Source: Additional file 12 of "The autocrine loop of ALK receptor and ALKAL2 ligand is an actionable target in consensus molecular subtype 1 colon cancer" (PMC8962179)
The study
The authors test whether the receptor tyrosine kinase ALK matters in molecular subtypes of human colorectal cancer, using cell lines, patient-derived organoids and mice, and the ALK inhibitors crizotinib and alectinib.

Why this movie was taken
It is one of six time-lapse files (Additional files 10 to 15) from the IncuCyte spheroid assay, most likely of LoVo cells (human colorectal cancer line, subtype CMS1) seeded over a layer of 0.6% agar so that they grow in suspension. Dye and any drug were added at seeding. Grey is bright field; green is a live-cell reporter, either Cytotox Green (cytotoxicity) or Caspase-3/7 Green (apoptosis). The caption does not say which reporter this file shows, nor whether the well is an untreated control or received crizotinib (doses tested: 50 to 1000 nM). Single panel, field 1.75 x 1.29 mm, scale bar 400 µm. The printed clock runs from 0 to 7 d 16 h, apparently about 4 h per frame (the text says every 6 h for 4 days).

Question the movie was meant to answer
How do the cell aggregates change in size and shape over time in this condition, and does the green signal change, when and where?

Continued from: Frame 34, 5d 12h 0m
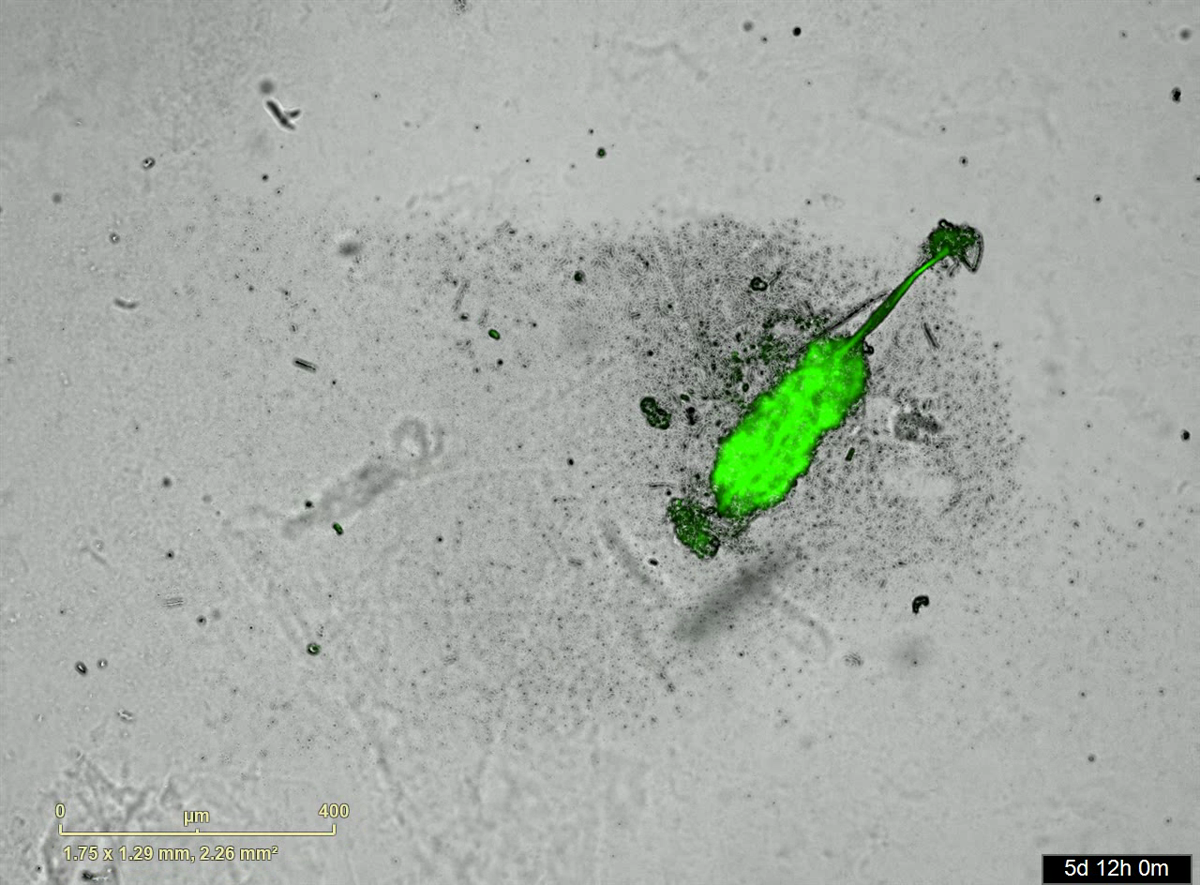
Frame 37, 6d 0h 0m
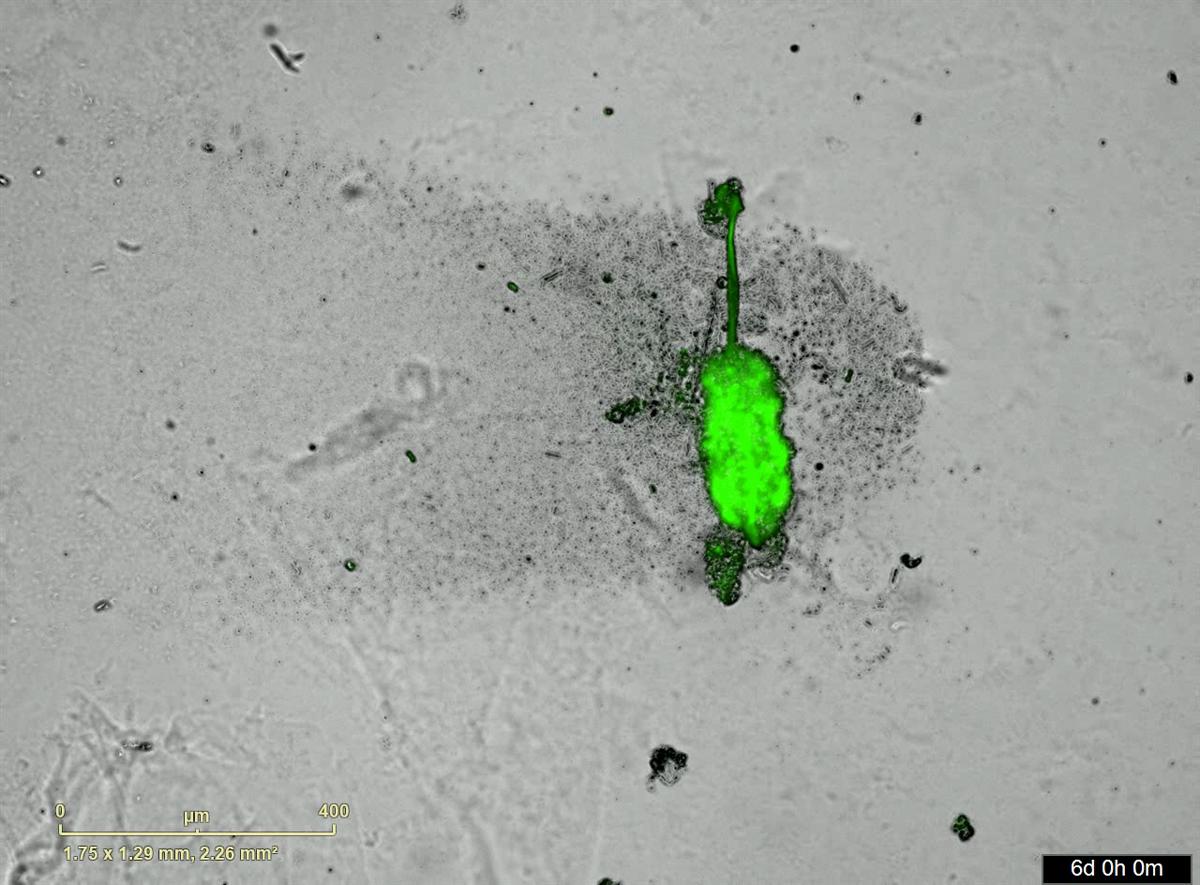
The main mass is still rounding, but slowly. It has become about a tenth shorter and slightly plumper, with a blunter outline. All of this shortening had occurred by 5d 20h, while the fibre was nearly still; the large swing in the last four hours left its length unchanged. Tilt is therefore a poor explanation and residual cortical and junctional tension a better one, although cell loss could also shorten it. The bare fibre hardly lengthened, so the cells are not clearly retreating further from the terminal bud.

The weakly labelled cluster at the far end kept its place beside the mass through the swing. A fragile tether or early adhesion may hold it, but nearby debris shifted too, so shared flow could explain this. A cleft remains, with no sign of merging.

Reporter signal stays strong throughout the mass and weak in the bud and neighbouring cluster, while labelled single bodies still lie alongside. The bright display may hide further increases, so this supports retained dead or dying cells without showing a new wave. No net growth is evident.

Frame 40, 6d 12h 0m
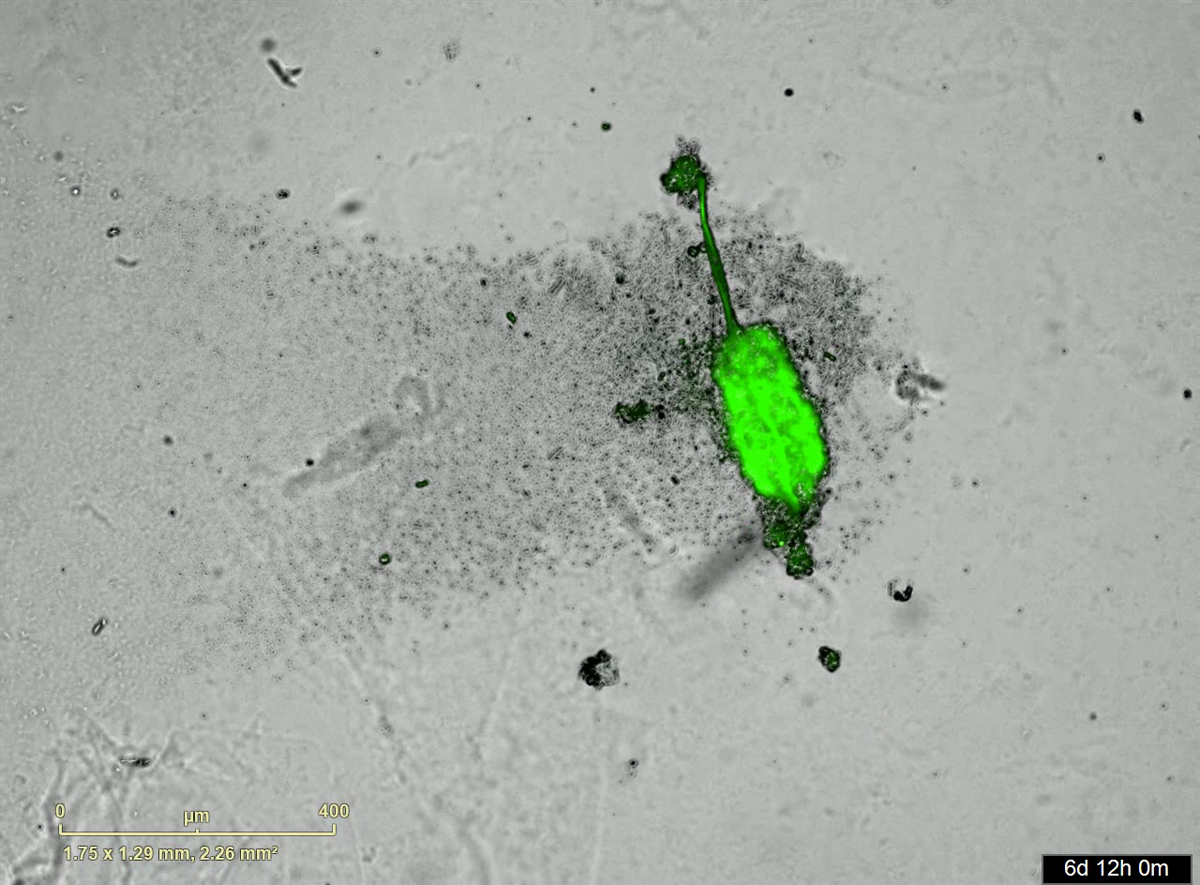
The far-end cluster now looks attached to the main mass, which weakens my earlier reading that shared flow might explain its position. By 6d 4h the cluster had changed from one oblong body into lobes and its cleft with the mass was harder to see. As the fibre swung, mostly in the last four hours, the cluster moved with the tip of the mass and came into line as a short, knobbly tail, while free clusters beyond it drifted in a different direction. New cell contacts, or debris trapped between them, probably bind the two. The lobes persist, so this is adhesion without compaction; some cells may have loosened, although rolling could also reshape the cluster.

The main mass has barely changed in size, so its rounding has nearly stalled and proliferation is not evident. Reporter signal remains near the display limit there and weak in the tail and terminal bud, suggesting retained dead or dying cells rather than a visible new wave of death.

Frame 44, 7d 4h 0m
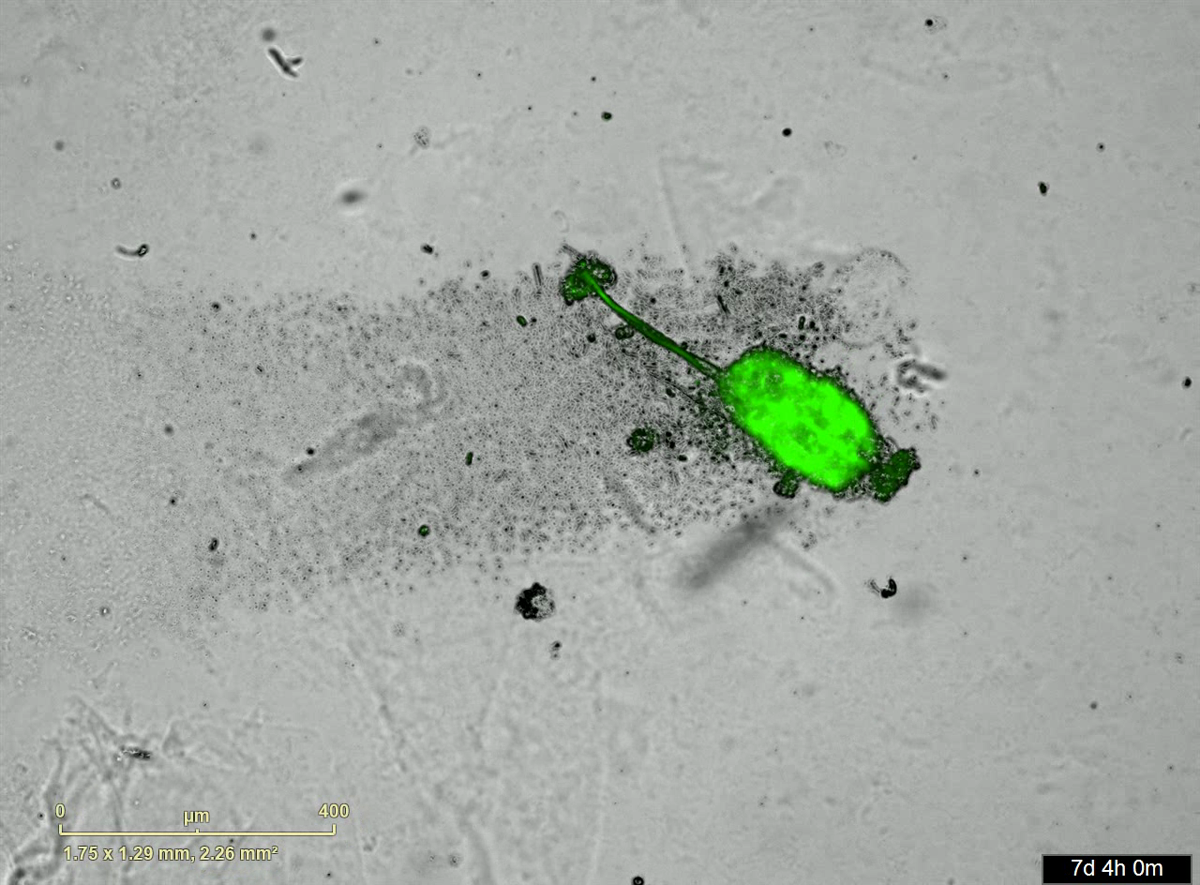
The aggregate is still gathering cells after a week, so adhesion remains active even though the main mass has nearly stopped changing size. A small free cluster held its place until about 6d 16h, then drifted more than 200 µm and came into contact with the mass's flank near the far end in the last four hours. Debris shifted in a broadly similar direction, so passive flow probably delivered it; whether junctions have formed is not yet clear.

The tail kept its place on the tip throughout a steady swing of the fibre, strengthening the case for real attachment. Its separate lobes folded into one blunt clump by about 6d 20h, so the compaction I found lacking has probably begun, although rolling could contribute. A ragged cluster beside the mass also drew into a rounder body.

Reporter signal stays near the display limit in the main mass and weak in the tail, bud and new arrival, giving no visible sign of spreading death or net proliferation.

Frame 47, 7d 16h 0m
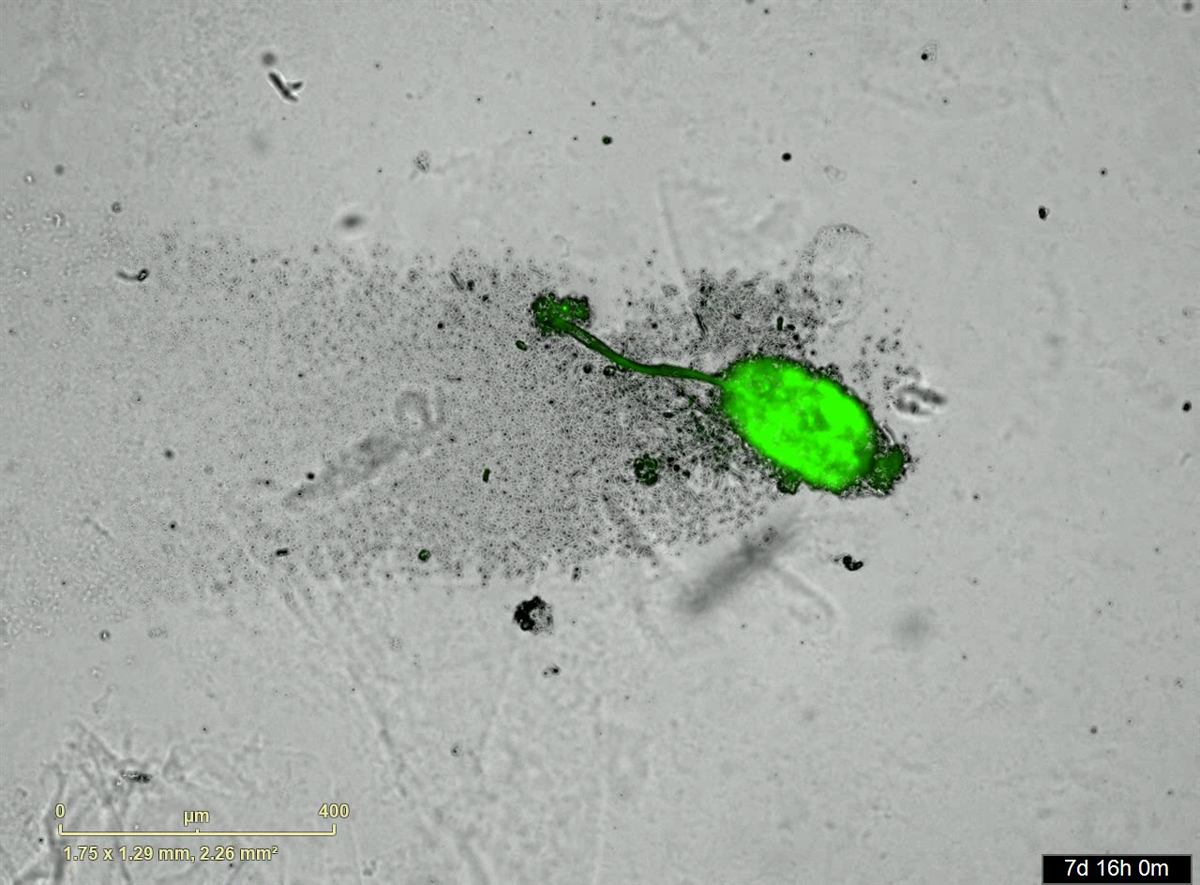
The last-captured cells are being drawn into the aggregate, so adhesion is again giving way to compaction. The tail stayed on the tip but tucked in and projects less, mostly between 7d 8h and 7d 12h. The flank cluster kept its contact and flattened into a low bump, which makes real junctions likelier than a chance touch. The main mass barely turned while the fibre bent and the terminal bud swung, so a new view explains these changes less well, though the tail could have folded passively. A nearby free cluster drifted with the debris and stayed separate.

The main mass is smoother in outline but hardly changed in size, with reporter signal still near the display limit. One small bright spot in the bud, off the fibre, may be a single dying cell. Over the week, capture and compaction shaped this aggregate more visibly than proliferation, and death signal concentrated in the large masses; the movie alone cannot link that to ALK inhibition.

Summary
The cells, probably LoVo and epithelial, could not grip the agar, so they stuck to one another and to a stray, probably autofluorescent fibre. From 0 to 3 d the masses grew mainly by capture. The swinging fibre and passive flow brought clusters together, contacts formed first, and compaction followed over hours, as when two free clusters fused by 2d 0h. Cadherin adhesion and actomyosin tension probably drove this, as in other spheroids (PMC6361217), but neither was labelled.

The two masses became sleeves by 1d and beads by about 3d 8h; the waist then filled from about 40 µm at 3d 8h to 95 µm at 5d 8h. By 5d 12h they were nearly one body, and by 7d 16h a smooth ellipsoid roughly 260 by 160 µm, with bare fibre leading to a small bud. Late clusters still attached at its far end.

Discrete cell-sized reporter spots appeared from 16 h, probably dying cells. Diffuse signal climbed steadily through the large masses until 2d 20h, then levelled off, with the brightest parts at the display limit, while small clusters stayed weak.

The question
Shape change is clear: scattered, lumpy clusters and two elongated masses (0d, 1d) became a neck-linked pair (2d 4h), a blunt rod (5d 12h) and a compact ellipsoid (7d 16h). Total tissue area did not grow after the first day. This is not what every well does: the main aggregates in Additional files 10 and 13 expanded about eight- and twelve-fold in projected area over the same week, while files 11, 14 and 15 stayed small like this one. This well therefore behaves like a growth-arrested one, probably drug-treated, though no dose is given.

Reporter signal reached about nine tenths of its final value by 2d 20h. It does not by itself explain the failure to grow, because the expanding aggregate in file 10 also became strongly labelled by 2d, though less intensely. Files 10 to 12 start dim and diffuse, whereas 13 to 15 start with many bright single cells, as a membrane-integrity dye would show after seeding. So this file probably carries the caspase-3/7 reporter. That grouping is an inference; thickness, fibre fluorescence and saturation still prevent a death count, and ALK dependence cannot be shown from one well.

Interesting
1. The cells withdrew from the fibre into one body (bare fibre at 5d 12h and 7d 16h). In file 11, cells beside another fibre also ended as a ball with bare fibre projecting. Cohesion may exceed cell-fibre adhesion. LoVo cells cannot make furin (PMC2662429), which might leave some integrin chains unprocessed and weaken grip. Withdrawal: fairly sure; mechanism: speculative. Test E-cadherin blockade, blebbistatin and furin re-expression on defined fibres.

2. The large mass became strongly labelled while attached small clusters stayed dim in the same medium (7d 16h); files 11, 14 and 15 show the same contrast. Crowding could favour death or retain dead cells, or thickness could simply stack signal. A hypoxic necrotic core is unlikely while the masses are about 100 µm wide, since colorectal spheroids in other work show one only above about 500 µm (PMC5352092). Difference: sure; cause: unsure. Test with confocal sections, a viability counterstain and size-sorted spheroids.

3. Fine particles surrounded the aggregate, sparse at 1d and widespread by 5d 12h. They also accumulated in non-growing files 11 and 15 but cleared in growing files 10 and 13; non-growing file 14 gathered few. They could be fragments from dying cells, drug or dye precipitate, or contaminants gathered by flow. Accumulation: sure; origin: unknown. Test cell-free wells with dye and drug, annexin V staining and microbial culture.

